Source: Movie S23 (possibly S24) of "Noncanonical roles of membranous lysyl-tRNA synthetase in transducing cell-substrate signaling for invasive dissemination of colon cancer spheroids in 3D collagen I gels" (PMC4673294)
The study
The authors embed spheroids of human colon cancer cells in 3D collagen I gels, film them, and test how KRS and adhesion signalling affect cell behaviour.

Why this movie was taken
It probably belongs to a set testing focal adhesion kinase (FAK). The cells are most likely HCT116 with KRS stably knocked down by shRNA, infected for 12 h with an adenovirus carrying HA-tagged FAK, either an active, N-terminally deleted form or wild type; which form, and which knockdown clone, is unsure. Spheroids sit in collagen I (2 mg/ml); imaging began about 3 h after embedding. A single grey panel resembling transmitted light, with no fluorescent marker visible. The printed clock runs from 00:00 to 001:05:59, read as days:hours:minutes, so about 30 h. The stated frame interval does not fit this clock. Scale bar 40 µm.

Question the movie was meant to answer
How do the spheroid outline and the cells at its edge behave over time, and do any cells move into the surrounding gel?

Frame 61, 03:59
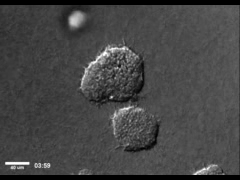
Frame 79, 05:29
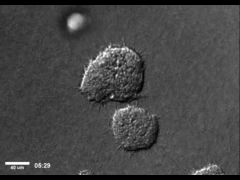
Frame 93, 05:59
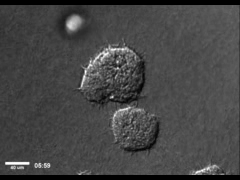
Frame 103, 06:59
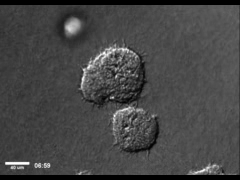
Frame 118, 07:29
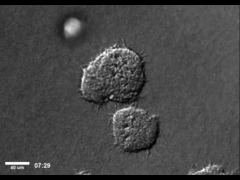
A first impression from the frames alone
The late lobe-dome boundary seems to be marked at the rim from the first hours. The notes treat the flank corner (03:59-16:59) and the late cleft and pit (after 20:59) as separate events, but in the close-ups they lie close together. A step or dip in the flank rim is visible at about 01:59-04:29, returns above the corner at about 10:29-12:59, and sits close to the nick and pit that appear by 001:01:59. The underside notch roughly faces it. Inference: a long-lived mechanical boundary crosses the spheroid, perhaps the seam of two incompletely merged aggregates, a contractile cable or a hinge. It would show first as small rim kinks and later as a fold. That would explain why the corner keeps returning to one place without needing a special collagen anchor.

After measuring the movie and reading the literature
A lasting edge dent becomes the later nick
A small dent in the edge of one colon-cancer spheroid stays in almost the same place from about 3 hours to the end of a 30-hour movie and becomes the late nick, but we found no sign that a mechanical boundary runs from it across the spheroid.

First, what is missing. The seam, cable or hinge idea needs depth, membrane labels or two-colour aggregates, and none exist. The two tests these files allow came out against it, and one of them lacks a positive control.

The movie is S23: HCT116 spheroids, KRS knockdown clone 5-4, with active N-terminally deleted FAK; caption and the Fig. 5C field agree.

Seen. The flank carries a shallow dent at 52-60 µm along a fixed chord in 57, 55 or 46 of 57 half-hourly images from 2.5 h on, depending on grey threshold. It slides from about 56 to 53 µm, where it is the late nick. It is about 1 µm deep, under a pixel, and mostly absent at 0.5-2 h, so the first reader dated it slightly early. It does not follow the image grid: position against stage drift has slopes of -0.26 to 0.03, where -1 would mean an artefact. Since it is one continuous dent, its match to the nick is continuity, not prediction.

Not supported. Motion does not split along the dent-notch line better than along arbitrary lines (17th-73rd percentile). At 24-30.5 h a 1 µm block shift would have been found; at 12-24 h only about 3 µm. No exceptional dark line joins dent and notch (14-33% of random chords match it), and the stretch below the pit is bright. By eye, a spheroid of the same clone in Fig. 5E shows what a seam can look like, a dark line across it for 13 h; S23 shows none. That figure also shows seams can occur in this clone, so a tight, silent seam remains possible. The recurrent corner is 24 µm away and fades near 16 h while the dent stays, so the boundary does not explain the corner.

The pit is a late event: it darkens in one 30-min step at 26.5 h, beside a cell that turns bright. Rounding or retraction of an edge cell is my inference; the cause is untested.

Repeats. Lasting dents are found on 3 of 5 other flanks, in 2 of 4 movies measured (S20, S24; not S19 or S22). S21, viewed only, holds a fixed two-lobed outline. S24 is wild-type FAK, so active FAK is not required for a lasting dent. The S24 right dent ends deeper but unevenly. No pit beside a dent was seen in the 5 other movies.

The paper says these spheroids stay static. Spheroid-fusion work follows necks between known pairs. What remains is a static irregularity in one spheroid with one late local opening.

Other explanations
(1) Seam of two incompletely merged aggregates, about 0.18. For: Fig. 5E, shKRS5-4 mock, shows what looks like a real seam in this clone, a dark line crossing a lobed spheroid at 0:00-13:00, and the S21 field has a two-lobed spheroid. In S23 the dent and notch roughly face each other. Against: no such line is visible in S23; the best dent-to-notch path is matched by 14-33% of random chords, and the pit-to-notch stretch is brighter than 63-89%. A two-block split there explains 2-10% of residual motion, 17th-73rd percentile of arbitrary lines. The path test was not run on the mock spheroid, so it has no positive control; a seam that does not slip is not excluded.
(2) Contractile cable or hinge, about 0.07. For: the notch deepens late by eye. Against: lobe and dome move alike at 24-30.5 h (0.17, 0.63 versus 0.49, 0.56 µm). Injected 1 µm shifts were detected in that window, but about 3 µm was needed at 12-24 h, so weaker early hinging is untested. At 1.5-12 h the two sides' mean motions differ by 0.9-1.3 µm; this was not tested for significance.
(3) Image-grid artefact, about 0.05: disfavoured by a check.
(4) The boundary as cause of the recurrent corner: 24 µm apart with different timing, not supported.

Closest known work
Nearest opened: PMC4673294 (passages), the same movie, reporting static spheroids; Fig. 5C shows the lobed form and Fig. 5E an apparent seam in the same clone, both without comment in the passages read. PMC7387529 (opened, passages): fusion of known spheroid pairs, neck radius followed over hours; young spheroids depart from the liquid-drop model as they compact. Same: grooves between aggregates last for hours. Differs: known pairs, outside gel, not cancer. PMC8358442 and PMC11069407: abstracts only, not opened. What is left as new: one dent in one spheroid followed from about 2.5 h to its late nick, and one pit opening beside it.

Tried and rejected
Brightest-peak edge tracking gave a false nick at 48 µm when an interior cell brightened; replaced by an outer threshold. Threshold tracking loses the dim lower flank, so the corner rests on a check. Whole-contour tracking ran into the neighbouring spheroid (main 0.49, null maximum 0.50) and is not used for it; other spheroids 0.74-0.87 in four, 0.49 in S22, 0.21 in S24 right. The earlier statement that the S24 dent deepens from -1.2 µm is withdrawn: a check gives an uneven course starting near -1.9 µm. Seam tests by motion and by darkness were negative. Heavy compression may damp small motions. Membrane, myosin, z-stack and two-colour tests cannot be run on these files.

